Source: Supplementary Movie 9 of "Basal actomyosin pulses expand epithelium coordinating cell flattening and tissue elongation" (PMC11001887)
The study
The authors film the follicular epithelium, the cell layer that surrounds the oocyte in the Drosophila egg chamber, in dissected egg chambers during late oogenesis. They ask how actomyosin at the basal side of these cells relates to changes in cell and tissue shape.

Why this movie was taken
It shows the basal network at fine scale in the earliest phase studied, before the shape changes of interest begin, for comparison with a later phase. No perturbation is described for this movie. LifeAct-GFP marks F-actin; Sqh-RFP marks Myosin-II (Sqh is its regulatory light chain). Images are super-resolved by random illumination microscopy (RIM) near the basal surface. Left panel: LifeAct, grey. Middle: MyoII, grey. Right: merge, LifeAct green and MyoII red. A cross in the first merged frame gives the axes: A (anterior) left, P (posterior) right, D (dorsal) up, V (ventral) down. The printed clock runs from 0 to 150 s over 31 frames, so about 5 s apart. Scale bar 2 µm.

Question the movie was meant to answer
How are basal F-actin and Myosin-II arranged relative to each other, and how, if at all, do they move or change over time?

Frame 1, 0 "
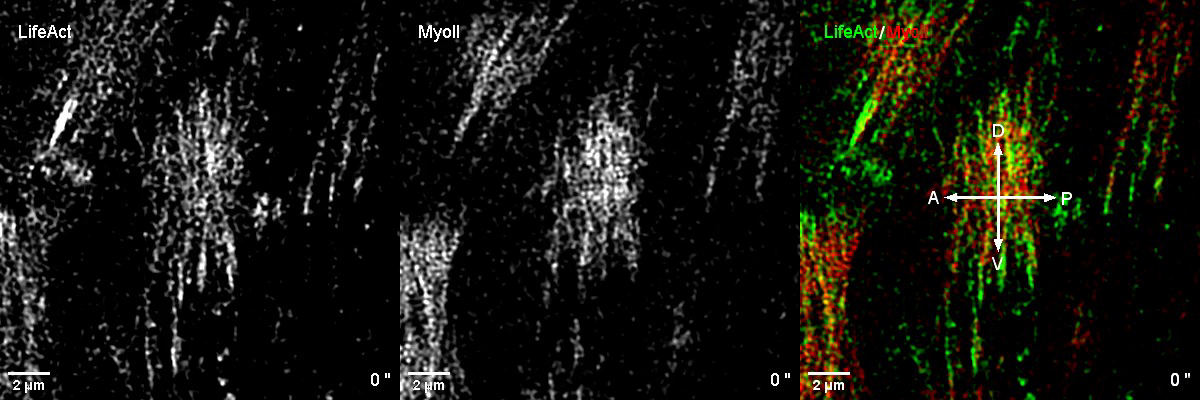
The basal cortex of several follicle cells carries parallel actomyosin bundles, resembling stress fibres, that run mostly dorsal-ventral, around the circumference of the egg chamber. In this epithelium, other work places integrin and Talin mainly at both ends of such bundles (PMC5399299), where they can hold onto the surrounding basement membrane. Myosin-II minifilaments pull on antiparallel actin within them, and the resulting tension, often pulsatile in mid to late oogenesis, resists widening of the growing egg chamber.

At time zero the array is already assembled and loaded with motor. In the central cell, LifeAct marks closely spaced filaments joined by a finer mesh, while Sqh forms dense puncta concentrated over the middle of the bundle. F-actin continues ventrally as thin strands with much less Myosin-II, so the motor sits mainly where filaments can be pulled together, and the actin-rich ends probably lead to adhesions. The anterior-dorsal cell fits this: its bundle ends in a thick LifeAct rod. Sqh follows the rod at about the same level as in the rest of that bundle and drops out only at its ventral tip, though no adhesion marker confirms an attachment there. Its fibres also tilt, so alignment is not identical between cells. The dark areas are probably sparse cortex or cortex outside the thin imaging plane.

One frame cannot show contraction. The following frames test whether motor and actin stay put, turn over, pulse or flow.

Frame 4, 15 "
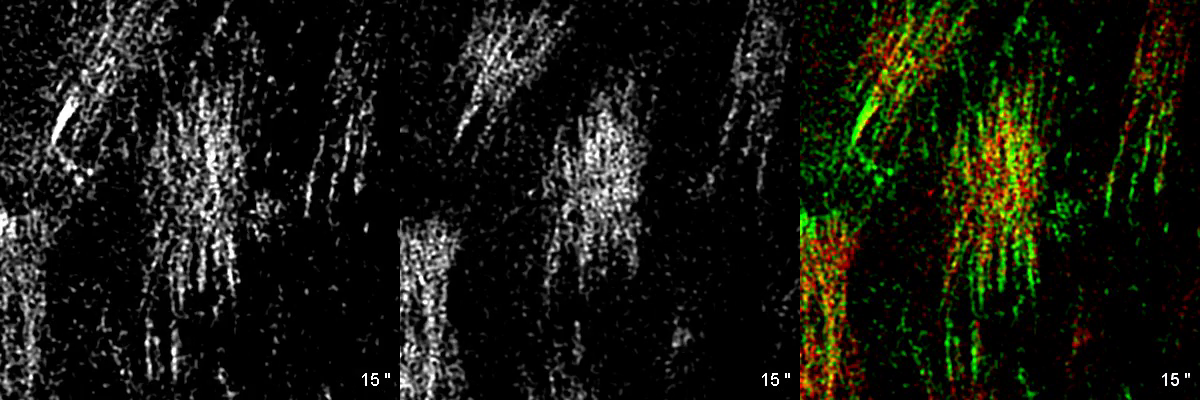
The follicle cells hold their basal bundles under what is probably steady load, with no contraction pulse or net flow in these 15 s. In the central cell, the Sqh-rich middle keeps its length, width and position, and the LifeAct-rich strands continue ventrally from the same places. The anterior-dorsal cell likewise keeps its tilted fibres and thick actin rod, as expected if their ends are anchored, though stability alone does not prove adhesion.

Within this stable frame, the Sqh puncta and fine actin mesh flicker from one time point to the next without a consistent direction. Patterns 15 s apart resemble each other almost as well as patterns 5 s apart, so most of this flicker is reconstruction noise, and real exchange of minifilaments and short filaments must be slower than that. The small, myosin-poor actin patches below the rod and posterior to the central bundle change shape while staying in place. They may be locally remodelling cortex or small protrusions, less constrained than the bundles.

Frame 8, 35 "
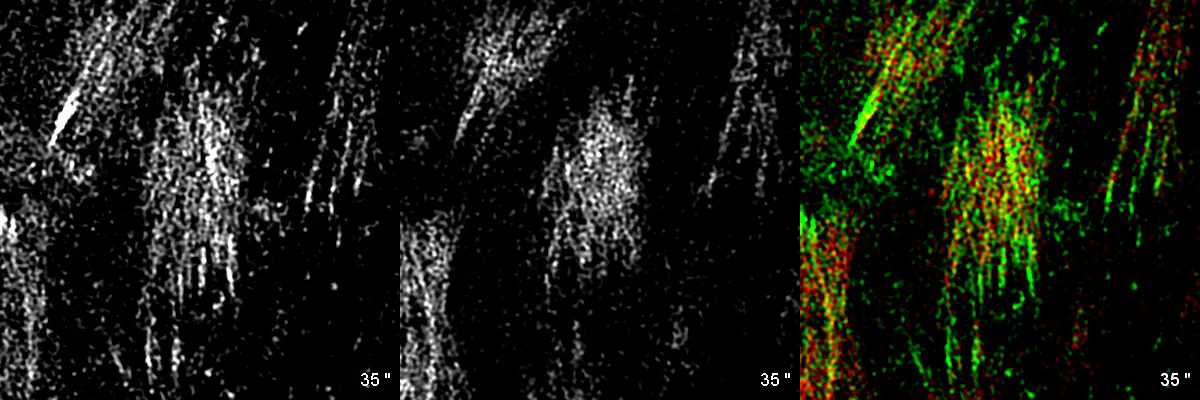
The follicle cells still hold their basal bundles without resolvable contraction or flow through 35 s. The central cell's Sqh-rich middle neither shortens nor narrows by an amount that stands out from noise, and its LifeAct strands still emerge ventrally at the same positions. Sqh looks slightly weaker in several bundles together, most in the anterior-ventral cell, which fits bleaching at least as well as motor release.

In the anterior-dorsal cell, the ventral tip of the actin rod barely moves while its intense part reaches slightly farther up the bundle at 30 and 35 s. Filaments may be joining or packing more tightly there behind an anchored end, but the change is close to the flicker. The myosin-poor actin clumps below the rod keep changing shape. Their brightest spots soften by 35 s while their total LifeAct stays about the same, so the actin there is probably spreading out or shifting slightly in the thin imaging plane, and the neighbouring bundles are not disturbed.

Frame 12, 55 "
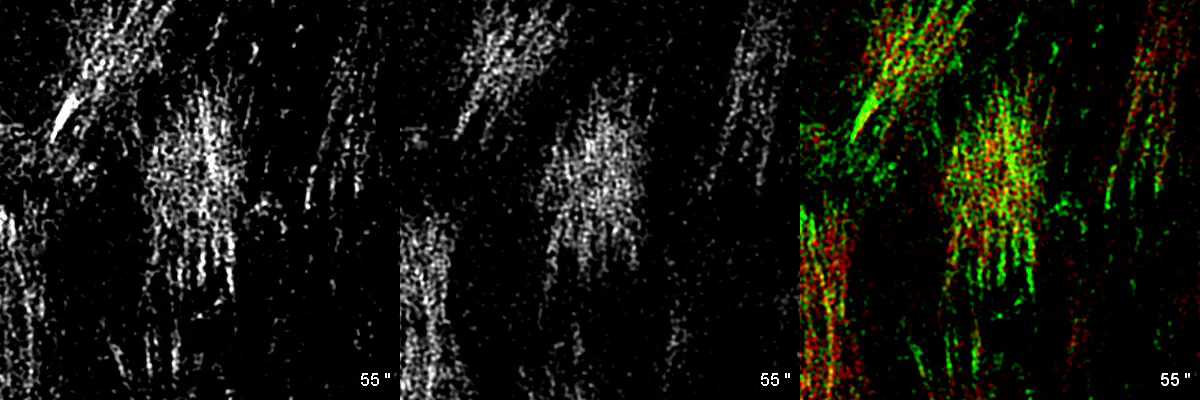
Neighbouring follicle cells begin to diverge in this interval, while the central cell still shows no clear pulse or directed flow; any shortening of its bundle by 55 s is no more than about 2%. Its Sqh-rich middle keeps its outline while its puncta flicker over a stable scaffold.

In the anterior-dorsal cell, LifeAct fills in between the fibres of the bundle body and Sqh there holds up slightly better than in the central cell, so this cell may be building up basal actomyosin. The rod's ventral tip stays put, as expected of an anchored end; its dorsal limit fluctuates and is no farther up than at 35 s. The anterior-ventral cell does the opposite: its LifeAct falls by about a quarter, through actin loss or movement out of the thin imaging plane. The actin clumps below the rod dim but persist as a changing mesh.

The central bundle's ventral strands now end before a clearer, actin-poor gap containing small fragments. The strands beyond it have their own faint Sqh streak, so they may belong to the next cell. At stages 9 to 10, filopodia running from stress fibres into the neighbour's cortex can also bridge such contacts (PMC7174421). No membrane marker settles this.

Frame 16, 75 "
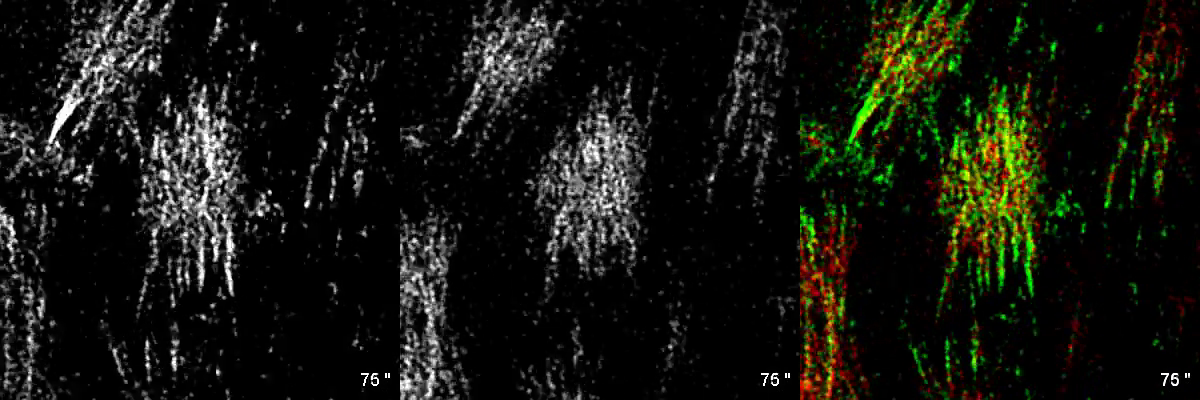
The anterior-dorsal follicle cell gains basal actomyosin through 75 s, the clearest change in the field. LifeAct thickens over its bundle, and Sqh in the dorsal part rises even though Sqh elsewhere is flat or fading. From 65 s, LifeAct runs more continuously from the rod into the fibres dorsal to it, and a thin parallel strand becomes easier to follow beside the rod, whose tip stays put. This looks like the rising part of a pulse in one cell, although a small change in focus could also bring fibres into view.

The central cell keeps its overall layout, but its fibres and puncta have drawn together along the dorsal-ventral axis by about 2%, small yet beyond the noise. Sqh also starts to spread over its anterior flank. The anterior-ventral cell continues to lose LifeAct.

The central bundle's most anterior strand reaches intermittently into the ventral gap, where Sqh sometimes accompanies it, so the gap is not uniformly empty and the cell boundary remains uncertain. The myosin-poor clumps below the rod keep reshaping in place.

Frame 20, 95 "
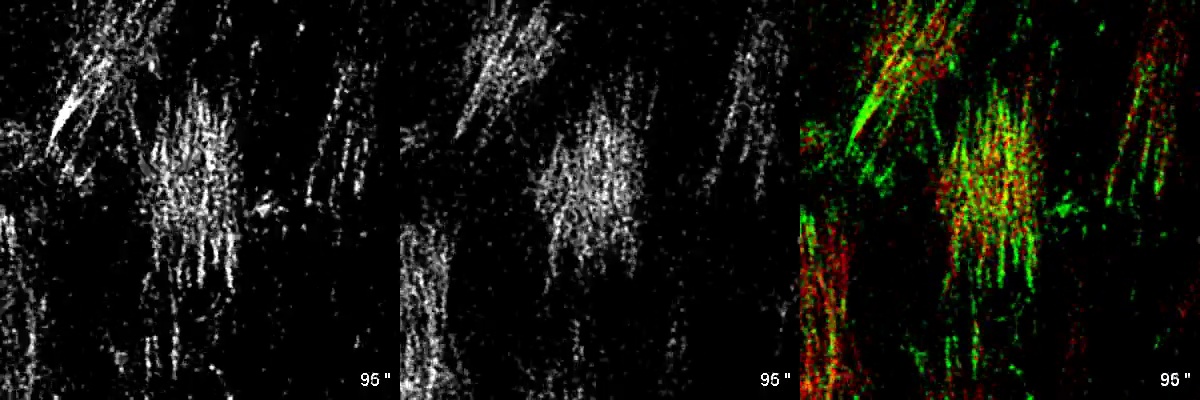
The central follicle cell's bundle is shortening very slowly along the dorsal-ventral axis: by 75 to 100 s its LifeAct and Sqh patterns have both drawn together by about 3% since the start. No abrupt pulse accompanies this. Meanwhile Sqh keeps accumulating on the bundle's anterior flank, where actin has also increased, while LifeAct has thinned along its posterior flank, so filaments and motor are being redistributed sideways or the basal surface is rolling slightly in the thin plane.

The anterior-dorsal cell holds the high LifeAct and Sqh it has built up. The rod's ventral tip stays anchored-looking while its dorsal end thickens, shortens and lengthens again; at 95 s it joins fibres above it, and the parallel strand beside it is more continuous. Filaments may be packing and loosening there. A thin actin strand from this cell's posterior edge towards the central bundle is also clearer from 85 s. With little Sqh, it could be a peripheral fibre, cortex at a cell edge or a protrusion.

The actin patch posterior to the central bundle looks brighter and more compact than at 75 s, yet the neighbouring fibres do not move with it, so its remodelling seems mechanically local.

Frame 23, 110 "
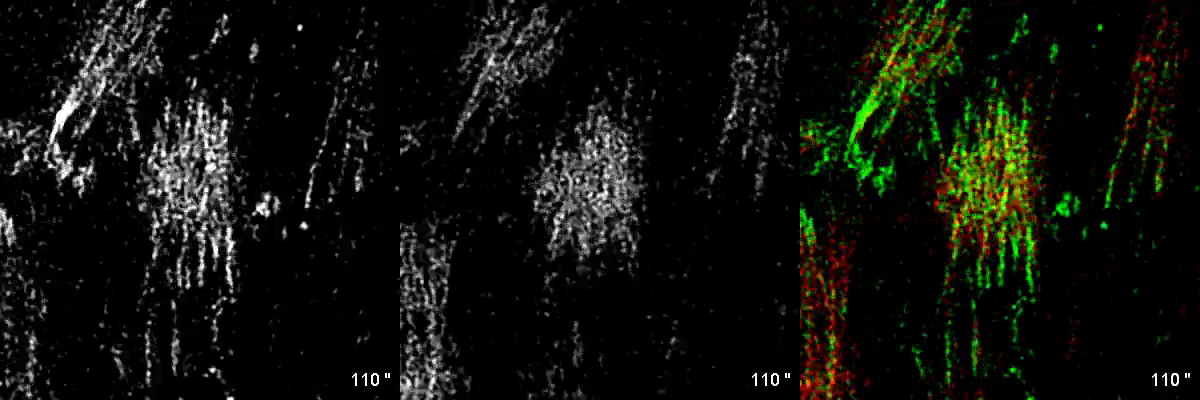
The central follicle cell continues its slow dorsal-ventral shortening, now about 4% by 110 s, with no abrupt pulse. Its ventral LifeAct strands have drawn in slightly, by a few tenths of a micrometre at most, and its Sqh-rich zone looks shorter still because Sqh also fades at the sparse ventral ends. Sqh keeps its raised level on the anterior flank, so the motor zone is becoming shorter and broader.

Sqh drops abruptly in every cell between 105 and 110 s. So sudden and shared a fall is better explained by focus or illumination than by coordinated motor release, but the drop is largest in the anterior-dorsal cell, where LifeAct also begins to decline after its earlier build-up.

In the posterior cell, the anterior-most actin fibre persists while its parallel neighbours become fainter and more broken, as Sqh weakens too. They may be losing filaments or tilting out of the thin imaging plane.

The anterior-dorsal rod keeps its place, and its parallel strand fades at 100 s and returns at 105 s. The myosin-poor clumps just below gain LifeAct and by 110 s seem to touch the rod's tip without displacing it. The patch posterior to the central bundle also rounds up.

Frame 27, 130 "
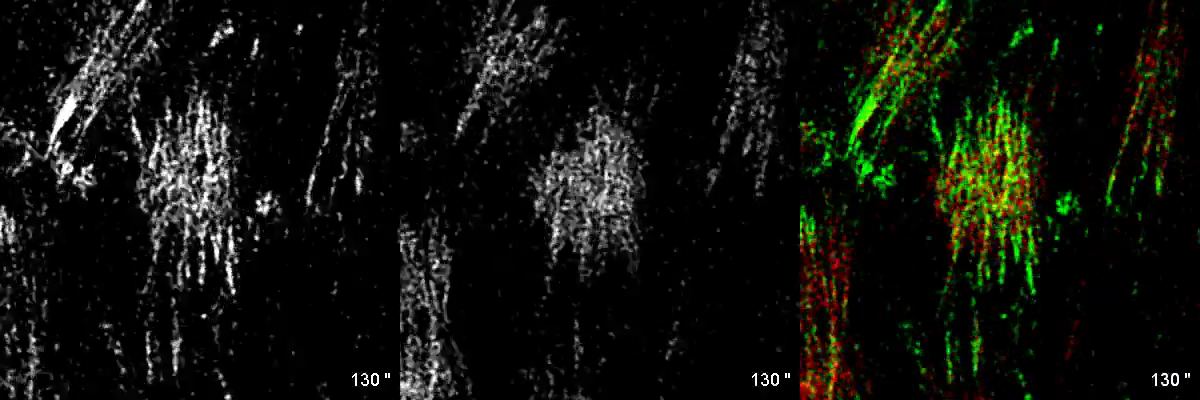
The central follicle cell's bundle stays slightly contracted along the dorsal-ventral axis through 130 s, by roughly 4 to 5% since the start, with no abrupt pulse or reversal. The LifeAct strands projecting ventrally remain recognisable while the mesh between them flickers, and Sqh remains spread over the anterior flank.

The anterior-dorsal cell is past its peak: LifeAct and Sqh over the bundle body are lower than around 75 to 100 s, and lower relative to the central cell as well. This is what a local rise and fall of actomyosin would look like, though focus drift cannot be excluded. The rod's ventral tip stays fixed. Its parallel strand weakens around 115–120 s and is continuous again at 130 s, repeating earlier reversals.

In the posterior cell, the fibres parallel to its anterior-most strand are distinct again by 130 s, and Sqh there again resolves into separate ventral streaks. Lasting filament loss is therefore unlikely; a focus change or reversible thinning fits better.

The thin strand at the anterior-dorsal cell's posterior edge becomes sharper and approaches the central bundle, but a mechanical link between them is not shown. The myosin-poor clumps below the rod keep reshaping in place, without visible pull on its tip.

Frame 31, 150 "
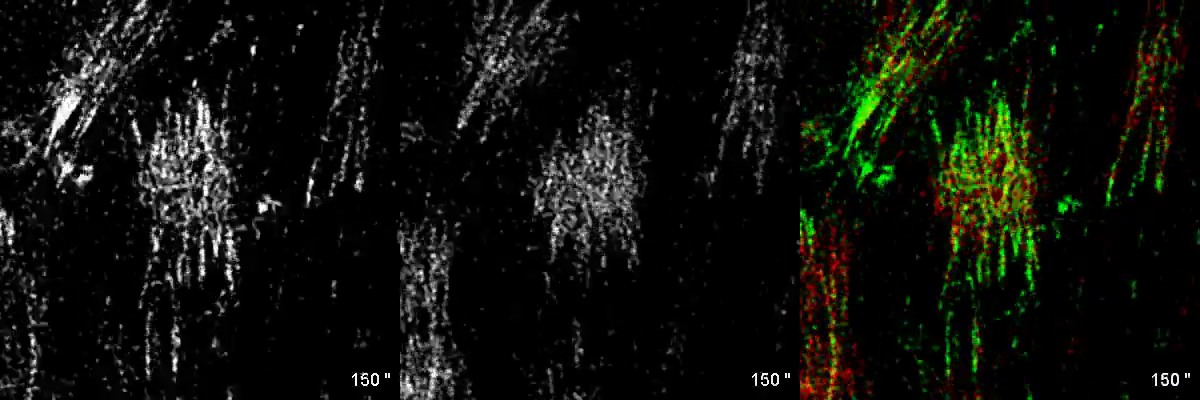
The central follicle cell ends the movie with its bundle mildly contracted: LifeAct and Sqh patterns have drawn together along the dorsal-ventral axis by about 4 to 6% in 150 s. Its Sqh-rich zone shrinks more, from roughly 7 to 6 µm, because motor also fades from the ends, while Sqh on the anterior flank has about doubled since the start. Myosin-II may be slowly shortening an anchored array and gathering over its middle; a tilt would have to be large, near 18°, to foreshorten it this much. Constant tension cannot be read from this. A model fitted to basal oscillations in these cells has a period near 7 min (PMC5865161), so the movie covers only part of one such cycle.

In the anterior-dorsal cell, LifeAct over the bundle body is back near its starting level. The rod's dorsal part broadens from about 135 s, and the strand beside it resolves into two fine filaments from 145 s. Its ventral tip stays in place, so filaments may be repacking behind an anchorage. The anterior-ventral cell ends with less than half its initial LifeAct. The myosin-poor patch posterior to the central bundle shrinks without moving the neighbouring fibres, again suggesting mechanically separate actin turnover or a focus change.

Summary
The follicle cells carry parallel basal bundles of F-actin and Myosin-II, mostly dorsal-ventral and tilted in the anterior-dorsal cell. In other work, integrin and Talin sit at both ends of such bundles (PMC5399299), and motor pulling on anchored actin makes circumferential tension. Here the array is already assembled at 0 s and keeps its layout to 150 s, but it is not static. The central cell's bundle shortens slowly along the dorsal-ventral axis, by about 4 to 6% in LifeAct and Sqh texture. Its Sqh-rich zone shrinks from about 7 to 6 µm while Sqh spreads over the anterior flank. Tension itself was not measured.

Cells differ. The anterior-dorsal cell's LifeAct rises, peaks around 75 to 100 s and falls, with Sqh following relative to the central cell, like a local pulse. The anterior-ventral cell loses more than half its LifeAct. Sqh dims in all cells, with a shared step at 110 s, so bleaching and focus contribute. The anterior-dorsal rod keeps its ventral tip and broadens dorsally from 135 s. The posterior cell's fibres weaken at 110 s and are clearer by 130 s. Myosin-poor actin clumps remodel between bundles throughout.

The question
Basal F-actin and Myosin-II share the same aligned bundles but do not match point for point. Sqh puncta concentrate over the central cell's middle, and LifeAct-rich strands extend beyond them ventrally (0, 75 and 150 s). Sqh also runs along most of the anterior-dorsal rod and is missing mainly from its tip. Both networks stay in register. In the central cell both ends draw gently towards the middle, a few tenths of a micrometre each (compare 0, 75, 110 and 150 s), without abrupt contraction or long-range flow. Most 5 s flicker is reconstruction noise; the underlying pattern changes over minutes.

The movie answers the arrangement clearly and the dynamics partly. Single puncta cannot be followed, 150 s is shorter than the roughly 7 min period in a model fitted to basal Myosin-II oscillations (PMC5865161), and the later phase is not shown.

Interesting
First, actin-rich, motor-poor ends may be adhesion sites that transmit force to the matrix. The paper's companion movie of the same phase shows Talin plaques dorsal and ventral to a similar Sqh-rich middle, so confidence is good in general, though these particular ends carry no adhesion marker. Imaging Talin with both markers, then cutting one end by laser and measuring recoil, would test anchorage and tension.

Second, neighbours change out of step: one shortens slowly, one brightens and fades, one loses LifeAct with relatively less Sqh loss. These could be different phases of asynchronous pulses. I am confident of the signals and of the central shortening, less of the cause, because tilt or focus could alter brightness cell by cell. Short z-stacks over at least 15 min, with per-cell ratios and a membrane marker, could decide.

Third, myosin-poor actin clumps below the rod and posterior to the central bundle remodel without moving nearby fibres. They could be branched cortex or small protrusions at cell edges. I am confident of the changing shapes, not of their identity. A membrane marker and Arp2/3 or SCAR depletion would help.

